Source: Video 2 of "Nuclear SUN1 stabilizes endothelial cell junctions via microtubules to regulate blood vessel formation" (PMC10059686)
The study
The authors reduce or remove SUN1, a LINC complex protein that links the nucleus to the cytoskeleton, in mouse retina, zebrafish embryos and cultured human umbilical vein endothelial cells (HUVEC), and examine blood vessel sprouting and cell-cell junctions.

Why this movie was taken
The retina is not suited to long live imaging, so sprouting was filmed in a 3D assay. HUVEC treated with SUN1 siRNA (knockdown) were coated onto microcarrier beads and embedded in a fibrin gel, with lung fibroblasts added to the well; sprouts grow from the beads into the gel. A companion movie shows cells given non-targeting siRNA. Single greyscale panel; no fluorescent marker is stated for this movie. Filming took place between days 4 and 6.5 of sprouting, with a 20× objective at 37°C, one frame every 30 min for about 60 h; the printed clock runs from 0.0 to 59.0 hr. Scale bar (black, lower right) 50 µm.

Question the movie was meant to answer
How do the length and shape of endothelial sprouts change over time when SUN1 is depleted?

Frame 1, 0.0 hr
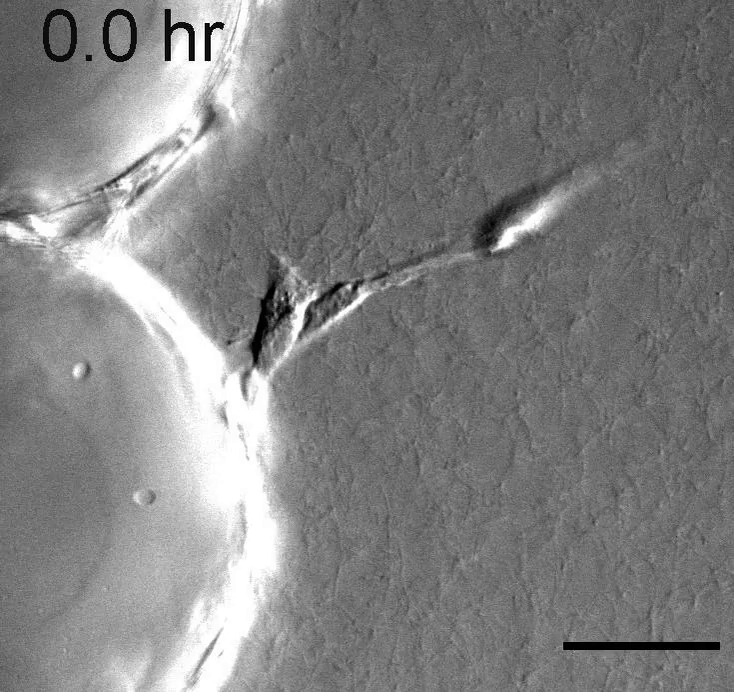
Endothelial cells here are rebuilding angiogenesis in a dish: SUN1-depleted HUVEC coat two neighbouring beads, which act as a surrogate parent vessel, and invade a fibrin gel while fibroblasts elsewhere in the well supply growth factors. In normal sprouting, a leading cell extends protrusions, grips and pulls the matrix and degrades it, while followers stay attached through VE-cadherin junctions, divide, and later form a lumen. SUN1 spans the inner nuclear membrane and, with nesprins, couples the nucleus to actin and microtubules. The experiment asks whether losing that coupling changes how far sprouts extend and how well they hold their shape.

At the start of filming, about day 4, one slender sprout has already left the lower bead. Its leading cell body lies roughly 90 µm from the base and sends a tapering process farther into the gel, giving a total reach near 150 µm. A thin strand, apparently one cell process wide, ties it to broader cells at the base, one of which extends short spikes sideways into the fibrin. No lumen is evident. So few cells over such a distance suggests a tenuous link, but young control sprouts can also be thin, so this frame alone cannot implicate SUN1.

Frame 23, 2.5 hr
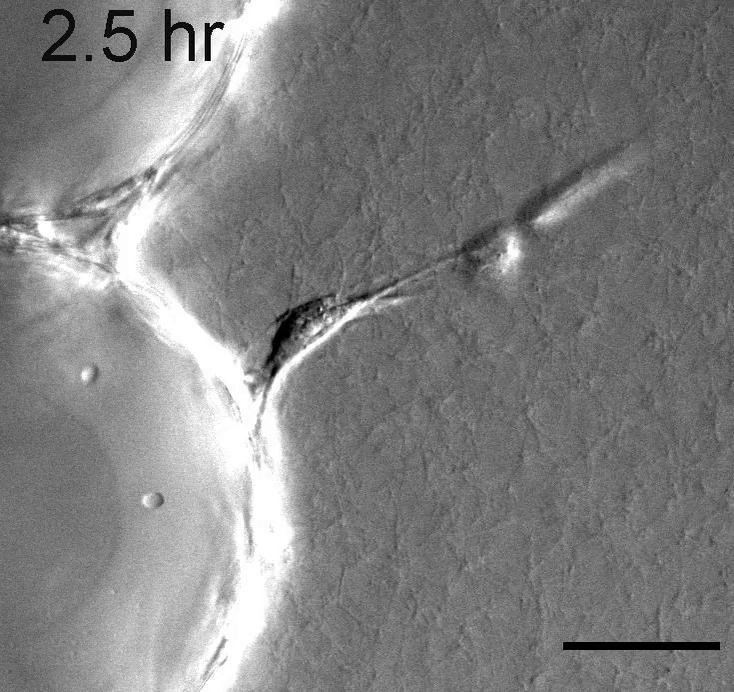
The leading cell has most likely divided, adding a cell to the sprout without lengthening it. It drew in its forward process and rounded into a compact oval by 1.0 hr while the rear strand stayed attached; by 1.5 hr the body was pinching in two, and by 2.0 hr two bodies lay one behind the other. Rounding then splitting within an hour fits mitosis, although without a DNA marker two overlapping cells separating cannot be fully excluded. The split ran roughly along the sprout, so the front daughter inherited the lead: it has spread into a slender process reaching about as far as before, near 150 µm. The rear daughter remains more compact, next to the strand.

At the base, the broad cell withdrew its sideways spikes and flattened along the sprout axis, probably by losing lateral adhesions and contracting toward its neighbour. Mitotic retraction is normal, so this brief shortening is not evidence of a SUN1 defect.

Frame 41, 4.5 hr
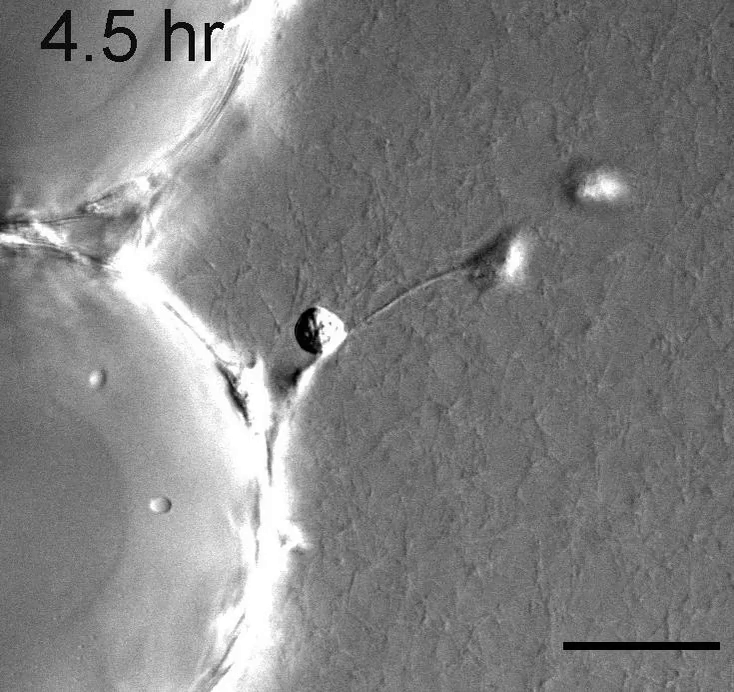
The sprout is losing continuity at its front as a cell near its base rounds up. The front daughter abandoned its extended shape soon after the presumed division: by 3.0 hr a gap had opened between it and the rear daughter, and by 3.5 hr it had contracted into a short, compact body. It now lies about 20 µm ahead with no visible bridge, and total reach has dropped to roughly 130 µm. It has probably lost matrix grip and perhaps its junction with its sister, although a thin out-of-focus link could persist. The rear daughter held its position, still tied to the base by the strand.

The broad basal cell stayed spread until 4.0 hr, then became a sphere about 16 µm across by 4.5 hr. Such abrupt rounding suggests mitotic entry, but detachment or early death remains possible until it divides or respreads. Weakened anchorage or junctions would fit SUN1 loss, but post-mitotic instability could look the same.

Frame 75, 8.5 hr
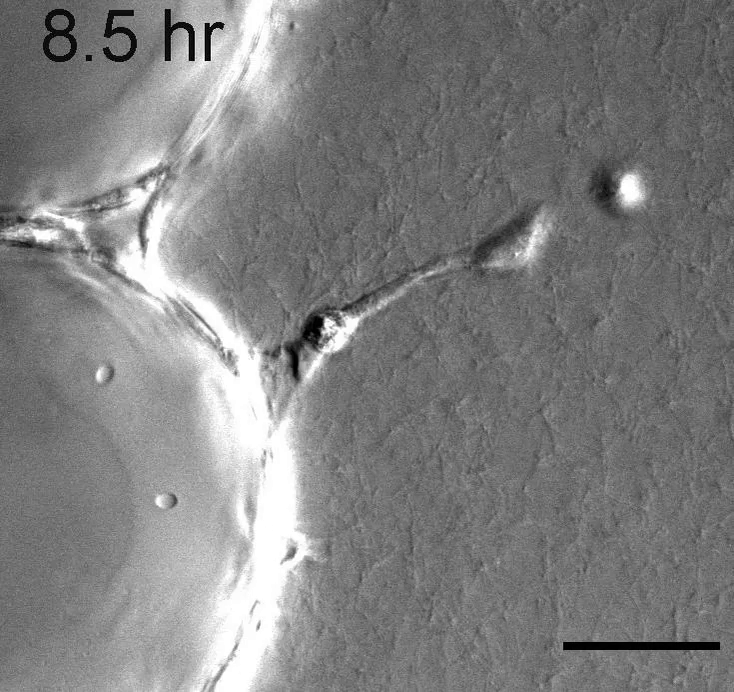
The sprout is reinforcing its rear connection while the separated front cell stays isolated. The basal cell stayed a sphere through 5.5 hr, then became an irregular, coarsely granular body by 6.0 hr without flattening back along the sprout. No two daughters can be resolved, so division remains unproven, and stress or early death is at least as likely. A dark sheet at the base, already beside the sphere at 4.5 hr, broadened and by 7.0 to 7.5 hr sent a fine process toward the bead. A neighbour is probably strengthening the anchor, although the granular cell could itself be regaining some adhesion.

From 6.0 hr the strand ahead of it thickened, probably because a basal cell spread along it. The rear daughter then broadened and, by 8.5 hr, sent its pointed front about 8 µm farther, making it the leading cell of the connected sprout, roughly 110 µm long. The front daughter moved about 4 µm outward by 5.0 hr and then held its place, still compact and with no visible bridge, which fits poor matrix grip. One sprout cannot tie that loss to SUN1.

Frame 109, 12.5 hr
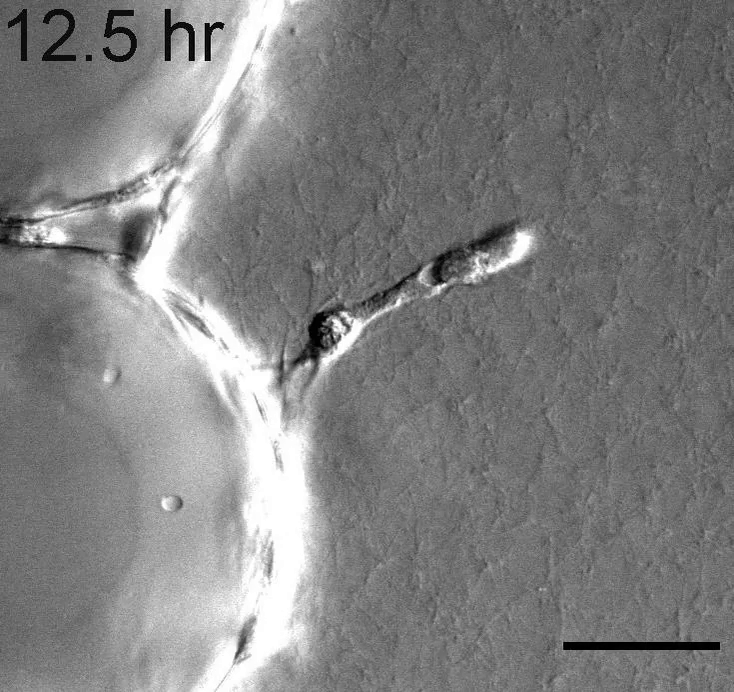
The sprout regains its front cell, then shortens as a joined unit. By 9.0 hr the rear daughter's pointed process had reached the isolated cell, and by 11.0 hr the two bodies formed one continuous column. Either a new junction formed or an unseen tether had survived the split, so the separation may never have been complete.

Reach was still about 125 µm at 11.5 hr, but the tip then pulled back roughly 25 µm within an hour, leaving a blunt, thicker front without visible protrusions. Actomyosin tension exceeding the tip's grip on fibrin would probably produce this; weak nuclear-cytoskeletal coupling could contribute, but ordinary retraction looks the same.

The basal cell remains compact and granular while a smooth strand passes beside it, so neighbours are probably carrying the connection while that cell is stressed or dying. On the lower bead, another cell's probing spike lengthened at 9.0 hr and was gone by 10.5 hr, founding no sprout.

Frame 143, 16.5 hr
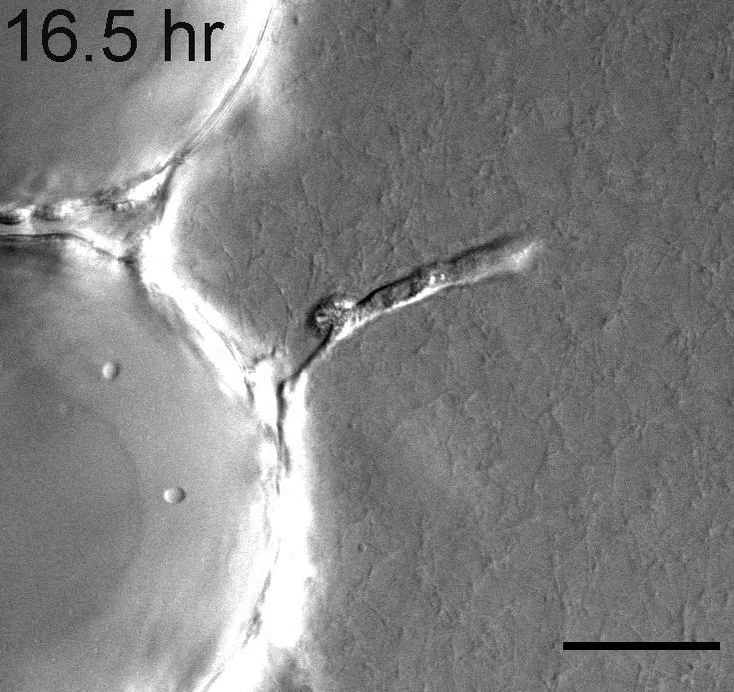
The sprout goes through one cycle of advance and retreat, with no net gain, while its link to the bead narrows. The front cell lost its compact shape by 13.0 hr and pushed a blunt tip about 15 µm forward by 13.5 hr. The tip held until 15.0 hr, then lost roughly 10 µm in half an hour, and by 16.5 hr reach was again just over 90 µm. The cells can therefore still protrude but do not keep the ground, probably because tip adhesions fail under contractile tension. This second retraction fits the instability SUN1 loss might cause, but needs the control for comparison.

The mid-sprout bulge, probably a cell body, flattened as the tip withdrew, leaving a slender column. At the base, several attachments merged into a single thin strand by 16.5 hr. The granular basal cell now sits beside this strand and has not respread after about ten hours, so it is probably dying or being excluded.

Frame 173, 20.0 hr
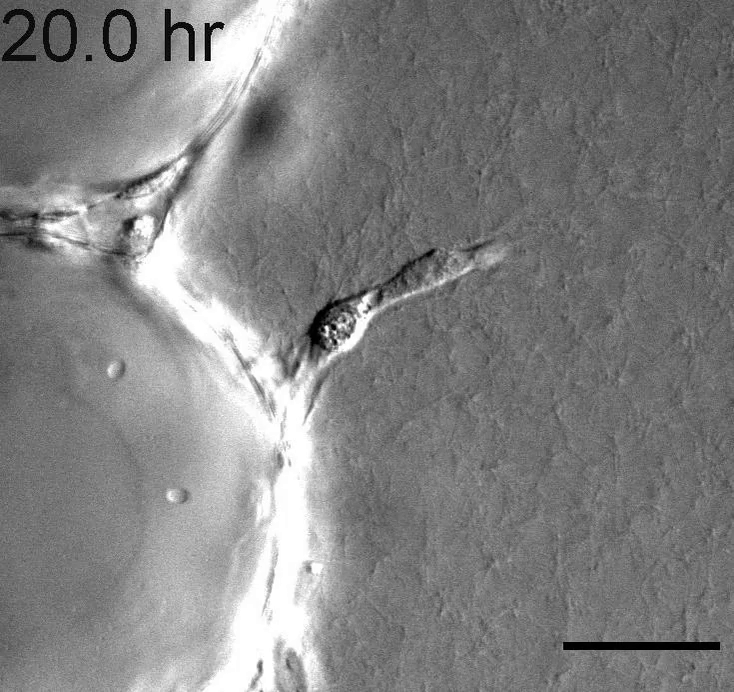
The sprout keeps losing ground, but slowly now: its tip creeps back roughly 10 µm, leaving a reach near 85 µm. Small forward spikes at 18.5 hr win no lasting advance, so the front cell still probes without holding the fibrin.

Cell contents also shift rearward. Bright granules in mid-column move toward the base from 17.0 hr and meet the granular basal cell by 19.5 hr, perhaps because a cell body is drawn back by contraction. The column ahead narrows, and by 20.0 hr a round, vesicle-filled body about 14 µm across lies in line with the sprout, where smooth strands now fork toward the bead. My suggestion that the granular cell was being excluded therefore looks wrong, though the vesicles still fit stress or early death, and overlapping cells could mimic incorporation.

Between the beads, a refractile rounded body appears within the bridging cell sheet from 18.5 hr. It could be a cell rounding for division or a dying cell; no split is visible yet.

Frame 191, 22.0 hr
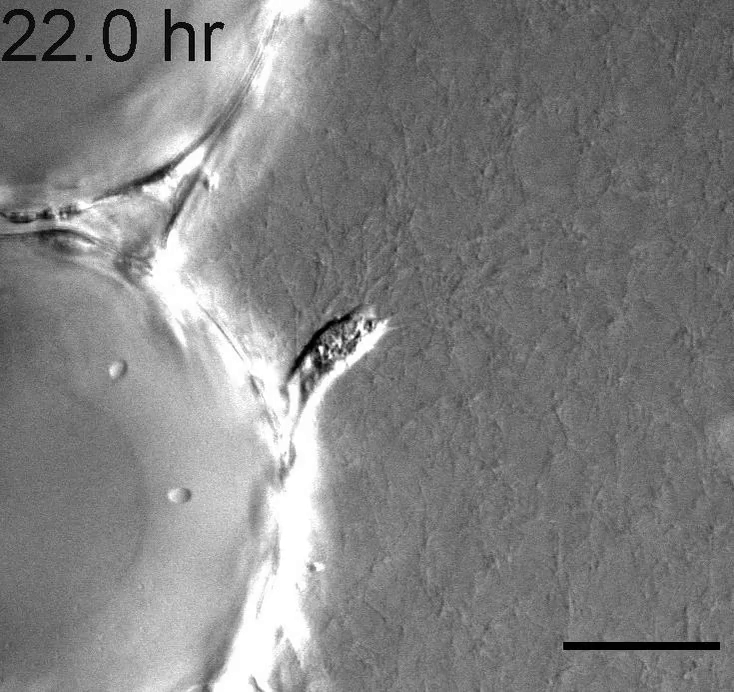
The sprout collapses toward its bead, turning the slow creep into a rapid retraction. Reach falls from about 85 µm to just under 50 µm in two hours, with the largest step, roughly 20 µm, between 20.5 and 21.0 hr. The front cell's column shortens onto the granular body until the two form one vesicle-filled spindle, while the base stays attached. No cell fragment is left in the gel, so the tip probably lost its fibrin adhesions and actomyosin tension pulled the cells back, rather than the column breaking.

At 21.0 hr a fine spike trailed ahead of the tip, probably a retraction fibre, and short points remain at the front. Faint streaks in the vacated gel may be fibrin the cells had aligned. This third and largest retreat strengthens the case for unstable sprouting, but a dying granular cell could also drive it.

Between the beads, the rounded body loses its outline by 21.5 hr without a visible split. It may have flattened or left focus, so neither division nor death is supported.

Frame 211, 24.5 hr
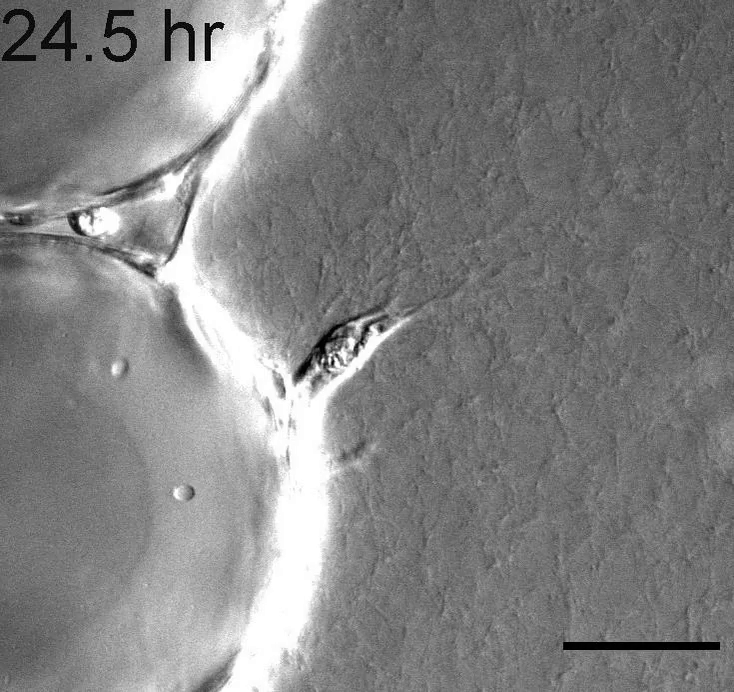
The sprout stops collapsing and begins probing again, still anchored to the bead. Its tip is blunt at 22.5 hr, gains a point about 13 µm longer by 23.0 hr, and holds it with little change until 24.0 hr. By 24.5 hr a thin process follows the track of the earlier sprout and is distinct to nearly 60 µm from the base; its faint end cannot be separated from streaks already present in the fibrin. The cells have probably restarted actin-driven protrusion along matrix they had already aligned or degraded.

The cell body stays near the base, so this is process extension, not migration. Smooth edges flank the vesicle-filled body, so a healthier neighbour may be making the process; a wholly dying sprout is now less likely.

Farther along the lower bead, another cell extends a slender spike from 23.0 hr, reaching roughly 15 µm. Between the beads, a refractile body about 16 µm across rounds up by 24.5 hr, so division or death is possible there.

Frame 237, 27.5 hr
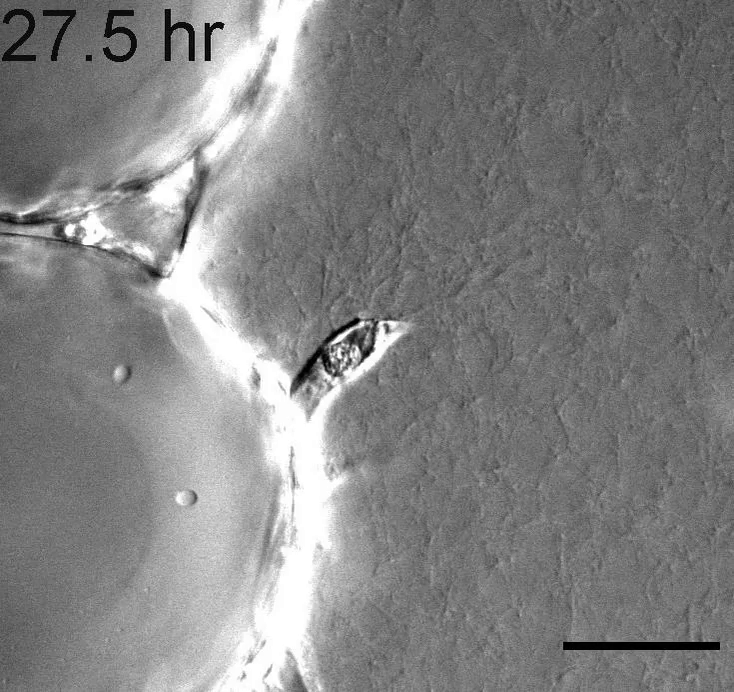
The sprout extends its new process a little farther, then loses it in a fourth retreat while staying attached to the bead. The process reaches roughly 65 µm at 25.5 hr and persists until 26.5 hr, then shortens to a pointed stub, leaving a reach near 45 µm by 27.5 hr. Streaks remain in the gel after it withdraws, which supports their being remodelled fibrin. Following an existing track did not secure the tip, probably because its adhesions again yielded to contraction, though failing health in these cells remains an alternative.

The vesicle-filled body stays in place but rounds more distinctly from 26.5 hr within smooth cell borders, with a clearer region toward the bead. A stressed cell wrapped by a neighbour would look like this, as would one vacuolated cell; a lumen cannot be inferred.

Farther along the bead, the other spike lengthens to about 25 µm at 26.5 hr, then mostly withdraws by 27.0 hr, so probing without consolidation is not confined to this sprout. The rounded body between the beads loses its outline by 25.5 hr without a visible split.

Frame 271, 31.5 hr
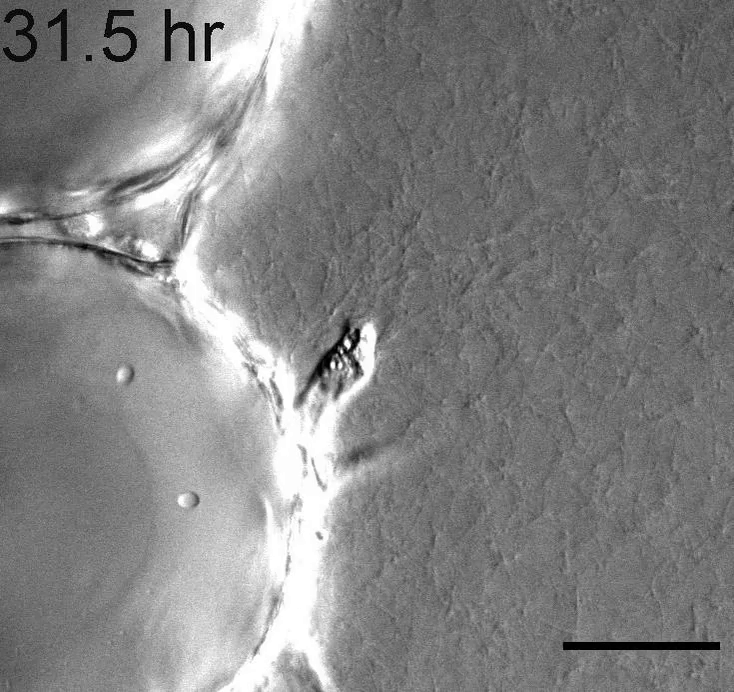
The sprout makes one more brief advance, then withdraws into a stump, its fifth retreat. Its front cell keeps a short point through 29.5 hr and extends a thin process by 30.0 hr, taking reach from about 42 to 54 µm. By 30.5 hr the process is gone and the tip is rounded, and by 31.5 hr reach is near 33 µm. Gain and loss each take about half an hour, so this cell protrudes quickly enough but does not hold the new ground; weak fibrin adhesions or a strong actomyosin pull would both do this.

The remaining body shortens and becomes irregular, with a few distinct round vesicles in place of the finer granules. This favours stress or degeneration of at least one cell, though the base stays attached and no fragmentation is visible.

Farther along the bead, the second spike renews its growth: a dark, out-of-focus thickening appears at its base by 29.5 hr and elongates to roughly 25 µm by 31.5 hr. A cell body may be entering this process, which could start a replacement sprout, but its earlier spike of similar length did not last.

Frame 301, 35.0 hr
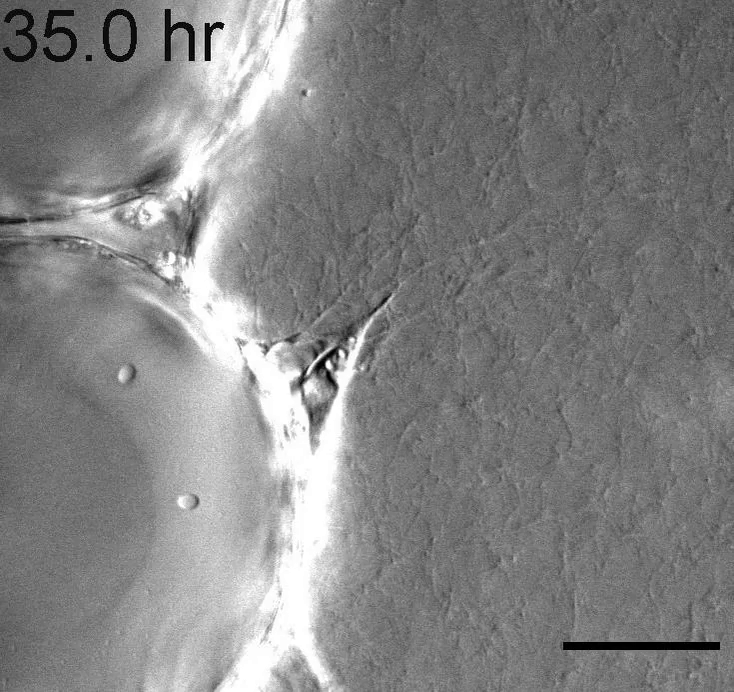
The sprout stops shortening and rebuilds at its base, where endothelial cells exchange places and resume modest protrusion. The vesicle-filled body slides back about 10 µm toward the bead between 32.0 and 33.5 hr and blends into the coat by 34.0 hr, while a smoother cell keeps the stump's front. That cell holds a short point, then extends a thin tip, so reach rises from about 33 to 48 µm by 35.0 hr, still within the range of earlier gains that were lost. Small granules appear in the gel against its flank by 33.5 hr, perhaps fragments shed by the stressed cell.

Beside it, a process leaves the bead by 33.5 hr and a smooth, rounded body appears behind it by 34.0 hr. By 35.0 hr this body fills the angle between bead and stump, so a neighbour is probably moving in along the aligned fibrin; its thin extension is hard to separate from the matrix streaks. Degeneration of the whole sprout is now less likely.

The second spike shortens from 32.0 hr and is gone by 33.0 hr, so it founds no replacement sprout. Between the beads, a granular body travels roughly 20 µm toward the gel-facing edge by 34.0 hr, consistent with a motile cell or one carried by its neighbours.

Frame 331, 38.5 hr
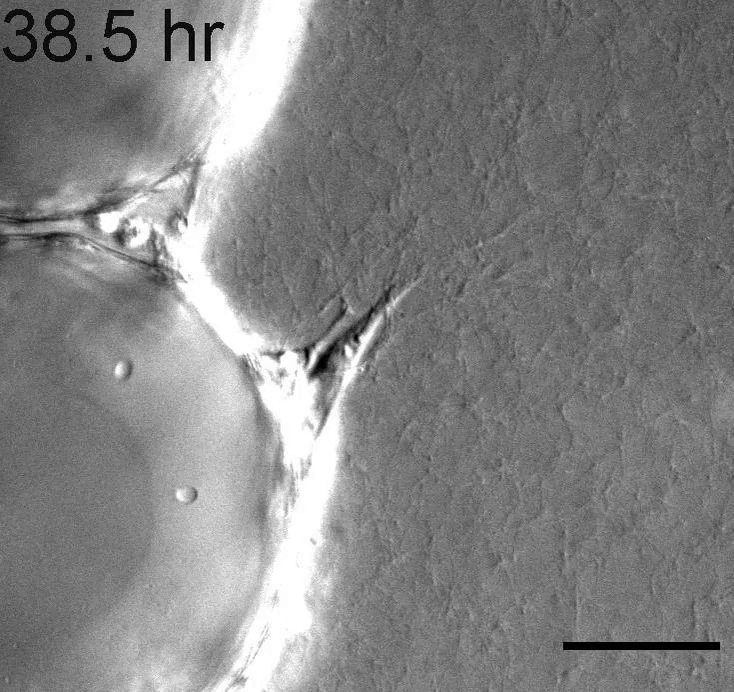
The sprout holds its rebuilt base but still cannot turn probing into steady advance. Its tip fluctuates by about 10 µm, extending at 35.5 and 37.0 hr and losing the gain half an hour later each time, and at 38.5 hr reach is again near 58 µm. These swings are smaller than the earlier collapses, probably because more cells share the anchor.

From 35.5 hr the neighbour's edge forms a taut arc between bead and sprout, as expected for a contractile border gripped at both ends, with its rounded body beneath. By 38.5 hr that body has lost its outline and a short process runs beside the sprout, probably the neighbour beginning to elongate.

Lower on the bead, an arm diverging from the surface is gone by 37.5 hr, another protrusion lost. Between the beads, the upper granular body moves back toward the cleft, and two refractile bodies lie there from 37.0 hr; division, fragmentation and overlap all remain possible.

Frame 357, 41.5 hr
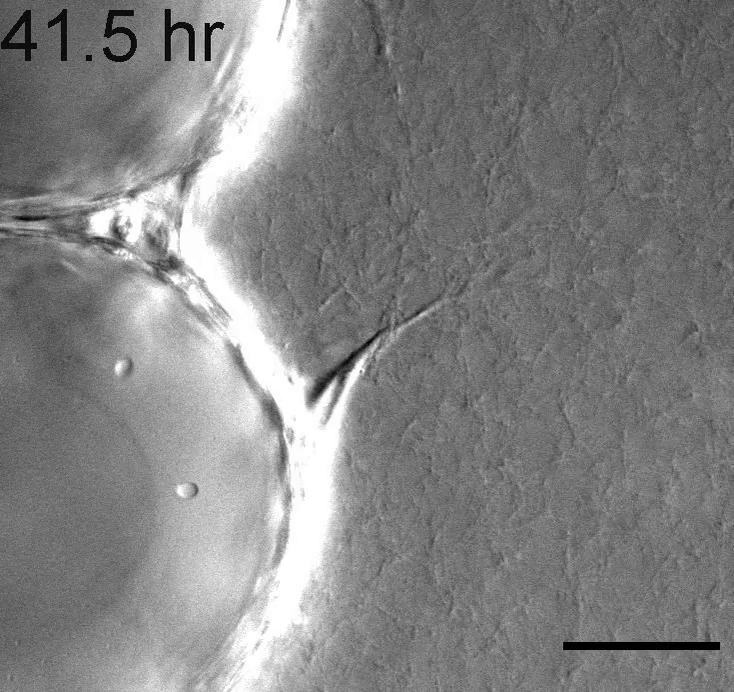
The sprout loses its reinforcing neighbour, then sends a thin process back into the gel. The neighbour withdraws its short process by 39.0 hr, leaving a streak that is probably aligned fibrin. Its granular body then flattens back onto the bead by 39.5 hr, opening the angle it had filled. I had suggested it was beginning to elongate into a second branch; instead it has given up the attempt.

Granular contents also leave the sprout's middle, so most cell bulk has probably moved back toward the bead. The remaining slender, forked column bends at its tip from 40.0 hr but does not collapse, so broad support was not essential to hold it. By 41.5 hr the process has gained roughly 10 µm in half an hour, reaching about 60 µm along the old track, though its faint end blends with the matrix.

Beyond the upper bead, a thin process enters the field by 41.5 hr, possibly from another sprout or a fibroblast. Granular bodies between the beads persist without a clear division.

